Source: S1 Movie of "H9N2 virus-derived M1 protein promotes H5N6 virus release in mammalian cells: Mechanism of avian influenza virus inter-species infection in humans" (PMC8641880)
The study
The authors compare avian influenza matrix protein M1 from different virus origins (H9N2 or H5N1) in an H5N6 virus background, and examine how M1, the viral surface protein hemagglutinin (HA) and the human host protein GNB1 behave in mammalian cells.

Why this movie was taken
It is a sample dataset showing the image analysis workflow for finding and tracking spots. Live human A549 lung epithelial cells were co-transfected with eGFP-M1, BFP-HA and mCherry-GNB1, the membrane was stained with CellMask Plasma Membrane 647, and cells were filmed in 3D by light-sheet microscopy (about 0.025 volumes per second). Blue, green and red balls (puncta) or arrows (tracks) stand for BFP-HA, eGFP-M1 and mCherry-GNB1; cyan is the cytoplasmic membrane. It is a single rendered 3D view with a small overview inset. The view and zoom differ between first and last frames; scale bar 10 µm at first, apparently 2 µm at the end. A clock is printed at lower right, starting at 0. The caption does not state the M1 origin.

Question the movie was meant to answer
Where are the three proteins' puncta relative to one another and the membrane, and how do they move?

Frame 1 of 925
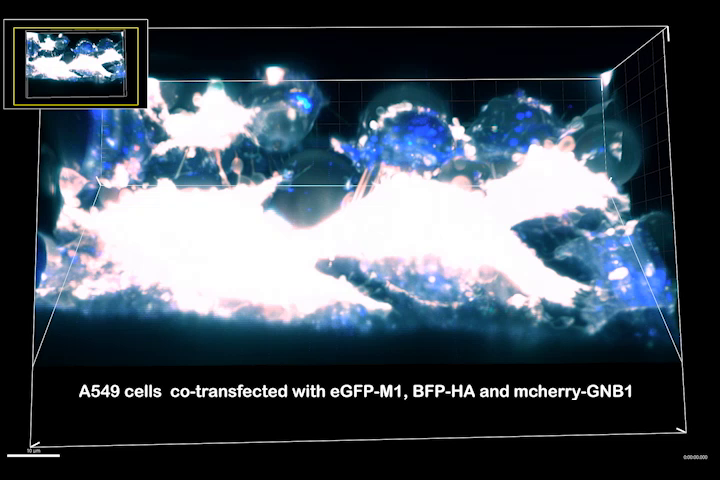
These A549 lung epithelial cells are making two influenza proteins and one host protein without being infected, so they isolate the steps by which viral parts move toward the cell surface. In infected cells, HA is made in the endoplasmic reticulum, passes through the Golgi and travels in vesicles to the plasma membrane. M1 is made in the cytosol, binds the inner face of membranes and lines the budding virion. GNB1 is a G-protein beta subunit that, paired with gamma, normally sits on the inner face of the plasma membrane and on internal membranes, relaying receptor signals. The experiment asks whether M1, HA and GNB1 puncta sit and travel together, and how near the membrane.

At time zero the cells differ in their signal balance. Several rounded cells are rich in BFP-HA, which fills much of the cell body and gathers in discrete puncta, probably transport or endosomal compartments, though aggregates from overexpression are possible. Neighbouring spread cells are so bright in the combined channels that the display saturates, hiding any co-localization. Small blebs stud many cell edges, and thin strands link some cells, perhaps retraction fibres. Faint, thin-walled balloons as wide as a cell body also rise around the central rounded cell, beside the right-hand cells and in the hollow between the two spread cells. They are probably giant blebs, and transfection stress could contribute. One frame cannot yet show movement.

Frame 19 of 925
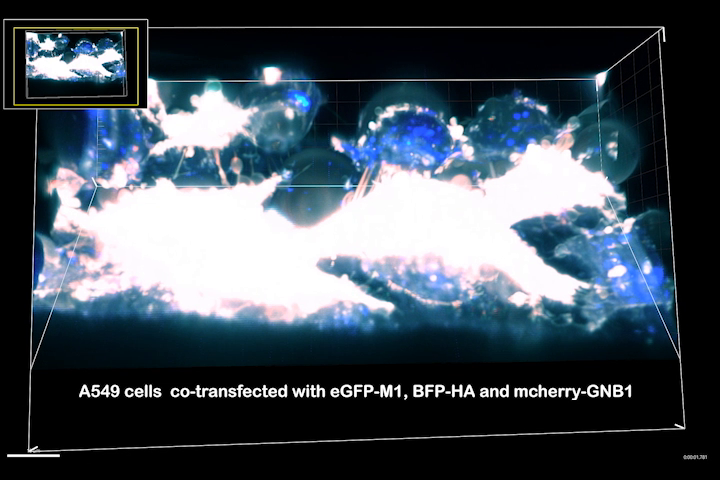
The cells keep their arrangement and their unequal protein load over this interval. In the rounded cells, the larger BFP-HA puncta hold nearly the same places relative to one another, including the close pair in the right-hand rounded cell. They are therefore not being carried quickly to the surface, and probably are large endosomal or lysosomal compartments, or overexpression aggregates, rather than small secretory carriers.

One small spot in that same cell behaves differently: it carries both eGFP-M1 and mCherry-GNB1 signal, without evident HA, and shifts by roughly 1.5 to 2 µm against the steady HA pair in the interval's single step. It could be a mobile vesicle or particle, inside the cell or in front of it. Elsewhere, the small hollow blebs between that cell and its bright neighbour change outline slightly, as if pressure pushes membrane off the actin cortex and actomyosin pulls it back, though the slight rotation of the view contributes. The clock reads only 1.8 s, less than the roughly 40 s stated per volume, so speeds cannot be judged safely. Saturation still hides shared transport in the brightest cells.

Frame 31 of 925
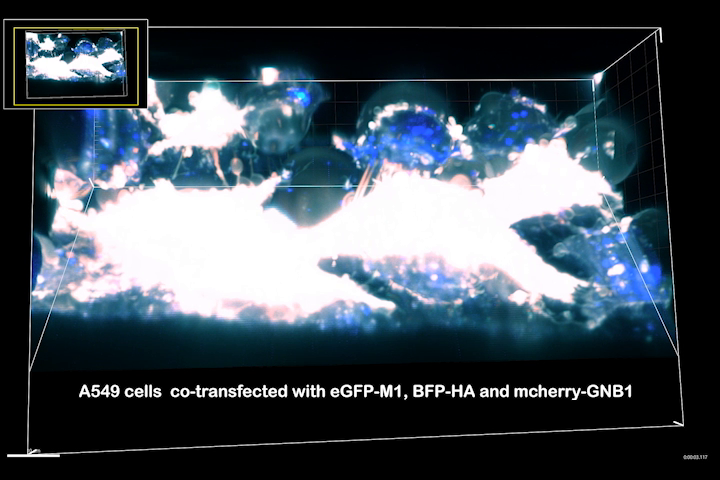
The bright spread cell keeps remodelling its edge. The pale, hollow bleb at its upper border, facing the right-hand rounded cell, shrinks early in the interval to a smaller, denser knob, and the knob broadens again in the last step. The slow turn of the view cannot explain this. Actomyosin probably rebuilt beneath the bleb and drew it in before the same patch of membrane was pushed out again.

The cells change once per clock second and hold still between, so each clock second is probably one new volume, and if volumes are about 40 s apart this interval spans little more than a minute. That fits bleb retraction over one to two minutes in other cells (PMC4632591).

The larger BFP-HA puncta, including the close pair, again stay put, which supports slow compartments or aggregates. The small spot in the same rounded cell is still present, with M1 and GNB1 signals side by side, and moves about a micrometre in each step. Side-by-side signals would arise if one moving carrier were imaged at different moments, so they need not mean two structures.

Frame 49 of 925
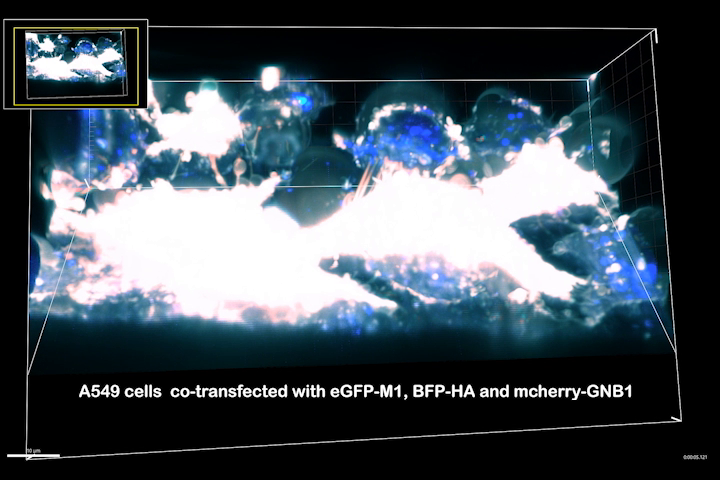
The cell beside the small bright one begins to come apart into two regions. Until now it was one smooth, rounded body with an HA-rich patch; in the two steps of this interval the HA-bearing part draws upward, and a dim, rounded balloon below it, poor in all three proteins, moves the other way. Thin strands appear where they separate. A cell body contracting away from a giant bleb would look like this, and so would a cell lifting off an underlying neighbour.

At the left end of the large spread cell, a blunt, bright finger lengthens by about a micrometre beneath a pale, pleated membrane fan that otherwise persists. A thin strand beside the fan shows separated marker signals, probably because it swings between channel exposures.

The strands beneath the small bright cell persist, including one ending in a bulb. That durability fits retraction fibres or tethers better than short-lived blebs.

BFP-HA puncta stay clustered in the rounded cells. The mobile M1- and GNB1-bearing spot is missing for one volume and reappears in the next, so it probably left the visible layer briefly.

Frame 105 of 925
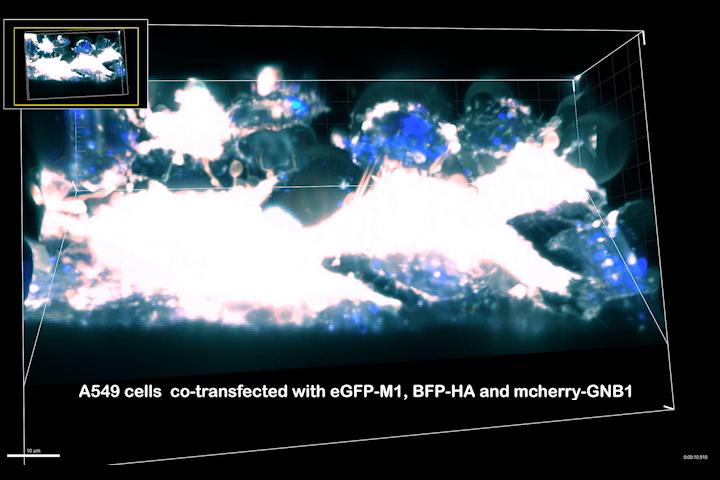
The rounded cells reorganise most, in two separate episodes. Early on, the cell beside the small bright one finishes parting from its dim balloon: its HA-rich part becomes a flattened, speckled band, while strands stretch over the balloon toward the spread cell and then persist. The body has probably contracted, leaving slack membrane and tethers behind.

Late in the interval, fine streaks and specks spread over the formerly smooth right-hand rounded cell. They are probably small membrane folds or vesicles, perhaps slack membrane wrinkling as the cell contracts, but movement during the slow scan could also streak the signal.

The close pair of BFP-HA puncta persists, though one of them gains other signal late, by a shared compartment or an overlying fold. The small spot with M1 and GNB1 signal is visible in volume after volume and wanders by up to about 2 µm per step without a steady direction, until the specks make it untraceable. M1 and GNB1 therefore seem to share a mobile structure there, apart from the large HA compartments. The finger on the large spread cell lengthens further while a strand above it swings. The hollow balloons persist, suggesting weak actomyosin retraction.

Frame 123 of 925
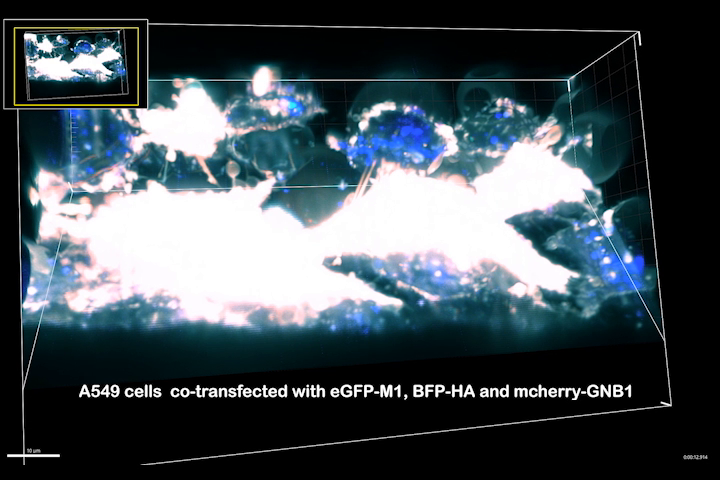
The small bright cell and the neighbouring end of the large spread cell keep reshaping their surfaces in two steps. In the first, a small rounded bleb bulges from the top of the small cell and then persists, while a thin membrane strand along the upper edge of the large cell is lost, probably retracted or broken. In the second, fine strands beside the left-hand HA-rich cell become longer and clearer. They could be retraction fibres pulled taut or protrusions, but the shifting view may also have exposed them. The stalked bulb beneath the small cell persists, again fitting a stable tether.

BFP-HA in the central rounded cell now resolves into separate puncta, so the earlier merging was probably overlap or temporary crowding, not fusion. The right-hand rounded cell remains speckled, making a purely one-scan artefact less likely. HA-rich compartments still stay within their cells, with no visible delivery to the surface, and saturation still hides M1 and GNB1 in the brightest cells.

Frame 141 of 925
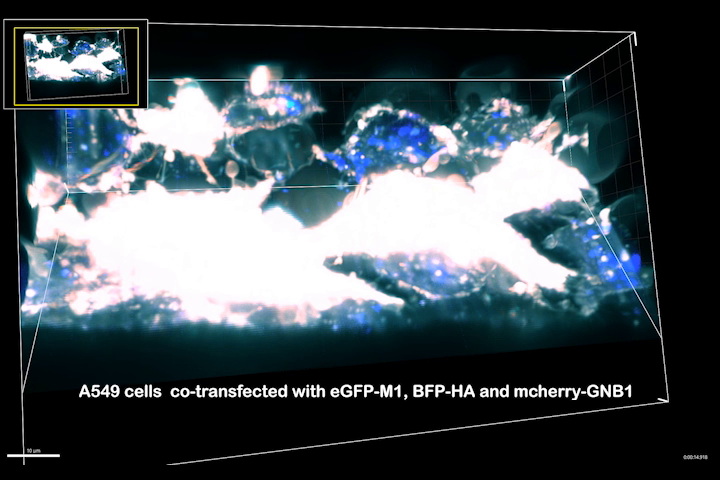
The central rounded cell changes shape in two steps early in the interval, then holds. Its body flattens and its HA-bearing side draws out toward a tapered tip, while the straight strands joining it to the spread cell below become shorter at each step. The cell has probably sagged or been pulled toward its neighbour, slackening or retracting these tethers; the slow turn of the view explains only part of this. At its opposite lower edge, a leaf-shaped protrusion widens and a hollow bleb becomes clearer beside it.

BFP-HA puncta shift with the cell body and change their spacing, so this is probably passive displacement rather than motor-driven transport. None visibly leaves for the surface.

At the left end of the large spread cell, the long finger collapses into low humps in the second step, probably drawn in or swung out of view. The balloon above the right-hand rounded cell loses its sharp outline, so it is less stable than I suggested earlier. That cell stays speckled, and its body starts to brighten, most of all in the GNB1 channel. M1 and GNB1 remain unreadable in the saturated cells.

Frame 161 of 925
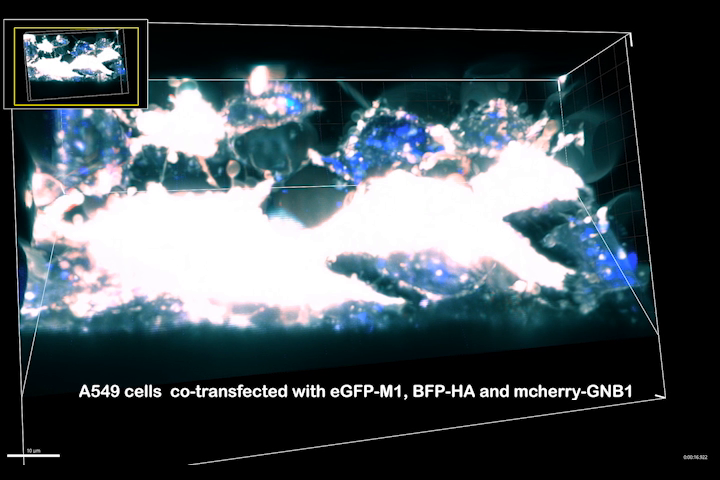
The left end of the large spread cell remodels fastest, in two steps. The low humps left by the earlier finger flatten first, then a thick, curved finger extends toward the HA-rich cell above and holds. A finger of similar size lay at this end before, so it either regrew within one volume or swung back into view. A pressure-driven, elongated bleb is possible, as is an actin-based protrusion or a folded membrane edge.

Fine strands beside that HA-rich cell first appear as several parallel copies with separated marker signals, then mostly vanish, as does one beneath the small bright cell. The copies probably record a strand swinging between channel exposures, so such separation cannot show that the proteins occupy different structures. The strands probably retracted or snapped, so they were more transient than taut retraction fibres. The stalked bulb nearby persists. A faint new filament also appears above the central rounded cell, perhaps a membrane tether.

The right-hand rounded cell keeps brightening in the GNB1 channel. The central cell keeps its tapered tip, and its BFP-HA puncta remain inside, still without visible delivery to the surface.

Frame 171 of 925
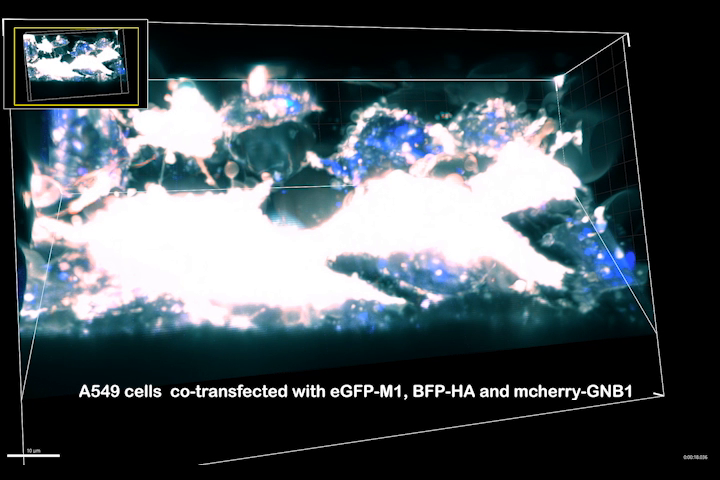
The finger at the left end of the large spread cell is changing its attachments. In the first step, it swings away from the blunt lobe and lies against the HA-rich cell above, opening a gap that exposes a pale bleb on the spread cell's shoulder. After a pause, it moves farther along that neighbour, trailing a thin tail. This flexible, narrowing shape weakens my elongated-bleb reading; a membrane fold or protrusion being pulled by adhesion or tension is more likely, and it may even belong to the HA-rich cell. The membrane-stain patch displaced from it early on probably reflects movement between channel exposures.

A curved strand also appears between the HA-rich and small bright cells in the last step, while the filament above the central cell separates and disappears, confirming that such links are short-lived. The stalked bulb persists. BFP-HA puncta stay within their cells, so this surface remodelling brings no visible HA delivery.

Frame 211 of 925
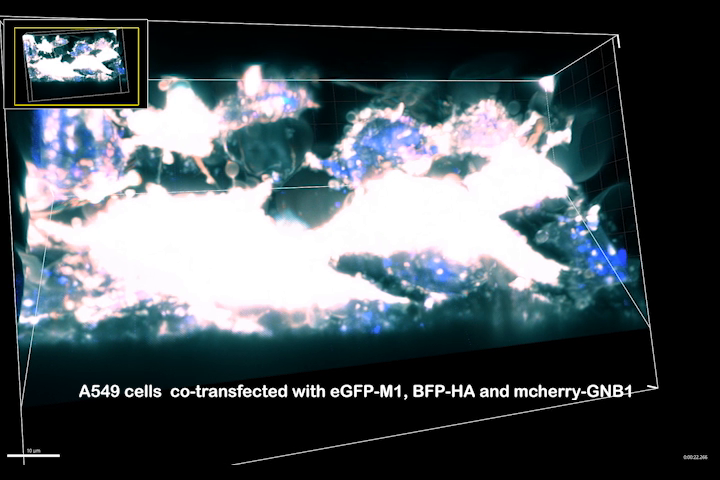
The right-hand rounded cell fills with mCherry-GNB1-channel signal, rising in every step until the display nearly saturates, and the central rounded cell begins the same rise. Dim areas and the empty background do not brighten, so this is not a display change. All markers rise, but GNB1 most. The cells may be concentrating protein as they contract, or a damaged membrane may be letting stain in; light-induced red fluorescence or channel bleed-through could also contribute. New GNB1 synthesis seems too slow. Because HA and M1 channels brighten too, the pale cell now hides its puncta.

The finger between the left-hand HA-rich cell and the large spread cell keeps swinging. It contracts into a compact mass, extends along the gap as a rod with a rounded bulb facing away from its attached side, flattens against the spread cell, then tilts up again. Its connection on the HA-rich cell's side seems to persist, so it more likely belongs to that cell than to the spread cell, as I first supposed. Strands at its base spread into parallel copies, again suggesting movement between channel exposures. The curved strand to the small bright cell disappears, while the stalked bulb endures.

BFP-HA puncta still show no visible delivery to the surface.

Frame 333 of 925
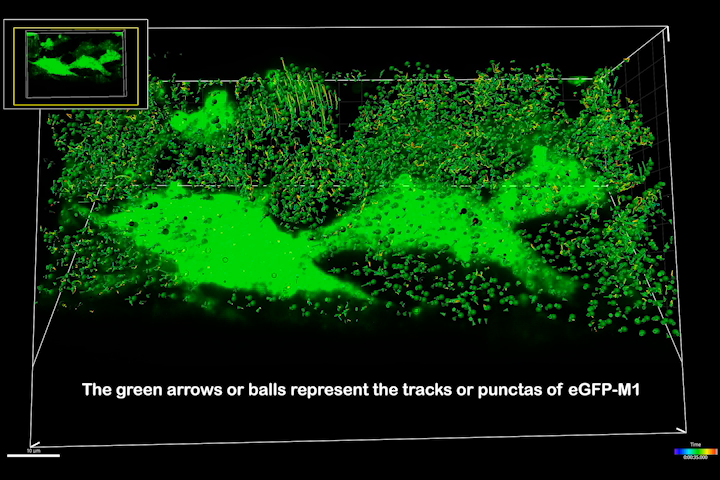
The rounded cells have changed greatly across a jump of the clock from 22 s to 35 s: those that were HA-rich with little GNB1 signal are now bright in both. The display balance may also have been altered at the jump, but the rise had already begun before it. BFP-HA fills spread and rounded cells alike, whereas diffuse eGFP-M1 is strong mainly in the spread cells and the small bright cell. M1's even filling fits a large soluble pool; in other cells, M1 expressed alone is mostly nuclear and cytosolic (PMC5096668). Membrane-bound puncta would be hard to see against it.

The tracks are a summary of all volumes. Most HA tracks are short and crooked, fitting confined motion or localisation error. Long, parallel HA tracks cluster in the cell beside the small bright one, and recur for M1. Their early ends lie nearer the spread cells and their late ends farther away, matching the raised position of that cell now. The whole cell has probably shifted several micrometres, rather than motors carrying each protein. An aligned HA group near the central cell fits its earlier flattening.

Some detections lie in gaps between bright cells and may be noise or faint membrane. Similar tracks alone do not show a shared carrier.

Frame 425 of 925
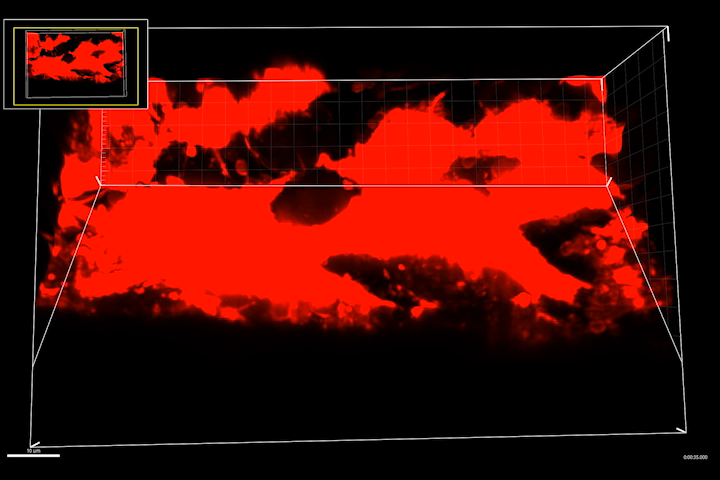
The cells carry mCherry-GNB1 far more widely than eGFP-M1. GNB1 fills the spread cells, the rounded cells including the HA-rich central one, and the blebs and thin strands beneath the small bright cell. This fits a protein that reaches the plasma membrane, but overexpressed G-beta without matching gamma could also remain cytosolic, and saturation hides any membrane enrichment. The rounded cells brightened in this channel during the movie, so their present load is not their starting load. The hollow between the two spread cells, where a faint balloon lay at the start, stays almost empty of GNB1, as it is of HA and M1, so the balloon is probably a watery giant bleb.

With the diffuse M1 signal removed, M1 detections appear throughout the spread cells too, mostly with very short tracks. They could be local clusters within the large soluble pool, or intensity noise picked up as spots. The long, parallel M1 tracks remain confined to the cell beside the small bright one, still favouring a whole-cell shift. Some regions I called gaps contain GNB1-bearing cells or blebs, so detections there need not be noise. The clock holds at 35 s, so no new movement is shown.

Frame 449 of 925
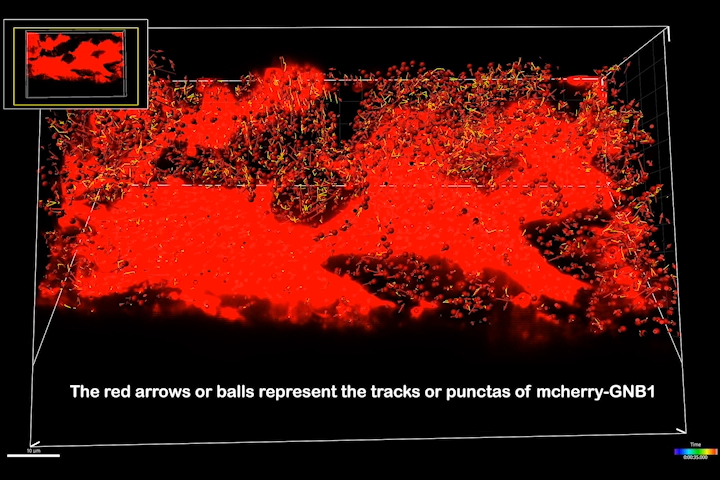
The cells carry GNB1 detections well beyond their brightest mCherry regions, including the dim balloon in the hollow between the two spread cells and the dim area above the right-hand cells. An empty wedge between these cell groups has almost none, so the detections are not uniform background noise. Many probably mark weak GNB1 on dim cells or membranes, although a local-contrast detector can also pick up noise there, and spot density does not measure protein amount.

Most tracks are short and point in different directions, fitting confined movement or localisation error. In the cell beside the small bright one, long GNB1 tracks run parallel, as HA and M1 tracks did. All three proteins sharing this pattern strengthens the whole-cell-shift reading over joint carrier transport.

A line of puncta crosses the spread cells below the central cell, perhaps marking a cell-cell border or membrane ridge. The clock holds at 35 s, so this is accumulated movement, not new behaviour.

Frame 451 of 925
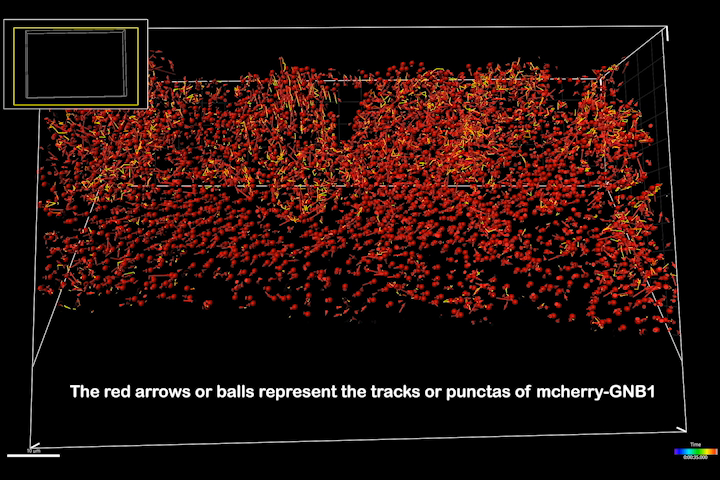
The spread cells contain GNB1 detections throughout their bodies, which their bright mCherry signal had hidden until it was removed. Most carry short tracks, and many in the large spread cell lean the same way. Neighbouring GNB1 structures carried independently should not move so uniformly, so this alignment probably reflects a small shift of the cell or of the whole sample. In the rounded cells and along the right edge, tracks are more crooked and tangled, fitting local jostling, surface remodelling or localisation error.

The even spacing of spots in the spread cells could mean the detector is dividing a large, diffuse GNB1 pool into many local maxima, so they need not all be vesicles or membrane clusters. The line of puncta I suggested might mark a cell border no longer stands out, so it was probably just where spots escaped the overlying signal. The empty wedge persists, and the clock still reads 35 s, so no new movement is shown.

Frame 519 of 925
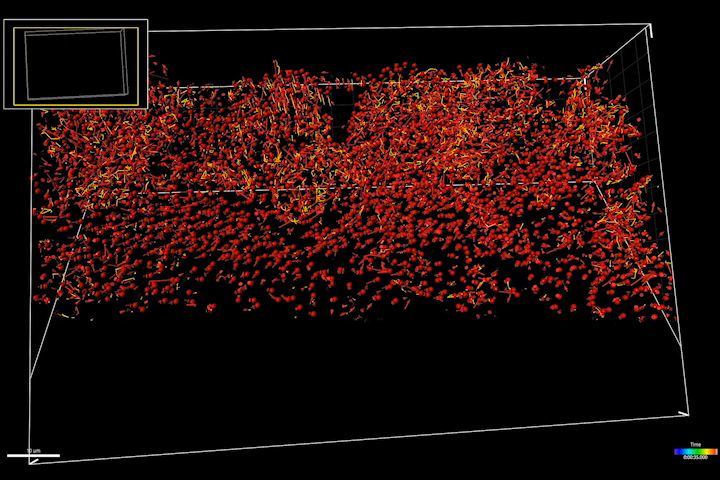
The cells show no new GNB1 movement here: puncta and tracks stay fixed, the clock holds at 35 s, and the only late change is a turn of the view. The turn does test the earlier readings slightly. The empty wedge between the cell groups stays open from the new angle, which supports a real space rather than a chance alignment of sparse spots, although the turn is small. The long GNB1 tracks in the cell beside the small bright one stay parallel, still consistent with that whole cell shifting.

Below that cell, short GNB1 tracks trace a rounded outline. They may follow the surface of a rounded cell or bleb, but without the membrane stain this is a guess.

I should soften my inference of confined GNB1 movement. If the time scale applies to the tracks, mostly late segments are visible, so some may look short because earlier parts are hidden or detections were not linked.

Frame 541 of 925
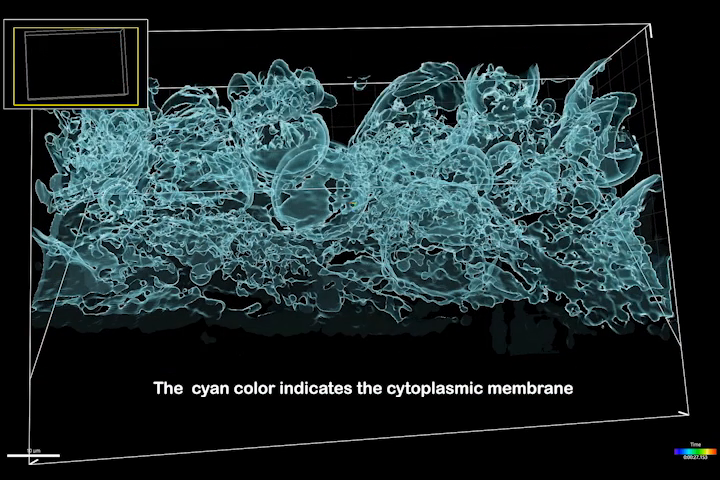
The cells' CellMask signal now gives the protein puncta a membrane context. The stain floods the spread cells instead of outlining them, probably through overlying surface folds plus dye taken up into internal membranes, though leaky cells or bleed-through could contribute. Its pattern follows eGFP-M1 closely, strong in the two spread cells and the small bright cell and weak in the rounded ones, unlike GNB1, which fills both. Cell thickness, shared stress or cross-talk could link stain and M1, so the stain should not be read as independent proof of membrane there.

The hollow between the two spread cells stays dark in the stain, yet the reconstruction draws a large, smooth, rounded shell there, just where short GNB1 tracks traced an outline. This fits a thin-walled giant bleb, with GNB1 at or near its surface. The empty wedge lacks membrane, so it is probably real extracellular space.

The dense mesh over the spread cells may be real folds, but thresholding a diffuse signal can also create false boundaries, so puncta cannot yet be placed inside or at the membrane. The clock steps back from 35 s to 27 s, so the slightly different final surface is an earlier state and not a new response.

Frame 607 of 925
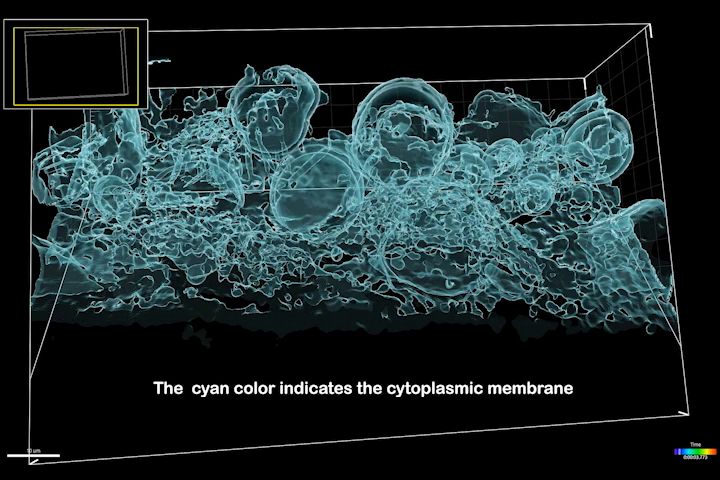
The cells are being shown in reverse: the clock steps from 27 s to 22 s, holds, then drops through 13 s and 8 s to 3.8 s, so the smooth shells at the end are the earlier state and not a recovery. Read forward, the upper, rounded cells and giant blebs begin as nearly complete, smooth shells, then become lobed and crowded with folds. The shell left of the empty wedge, which belongs to the cell beside the small bright one, is smooth at 3.8 s and lobed by 8 s. That matches the time when this cell's HA-rich body parted from its balloon. The shell right of the wedge, over the central HA-rich cell, stays smooth at 13 s and gains holes by 22 s, more at 27 s. The mesh over the spread cells nearer the substrate changes much less, as expected if adhesion steadies them.

Two views of the data thus agree that surfaces became wrinkled and lobed, probably through cortical contraction or slack membrane, with light or transfection stress possibly contributing. The holes are probably not real ruptures: CellMask bleaching or internalisation could drop patches below the surface threshold, and motion during scanning could distort shells. Puncta are mostly hidden, so their relation to the membrane remains open.

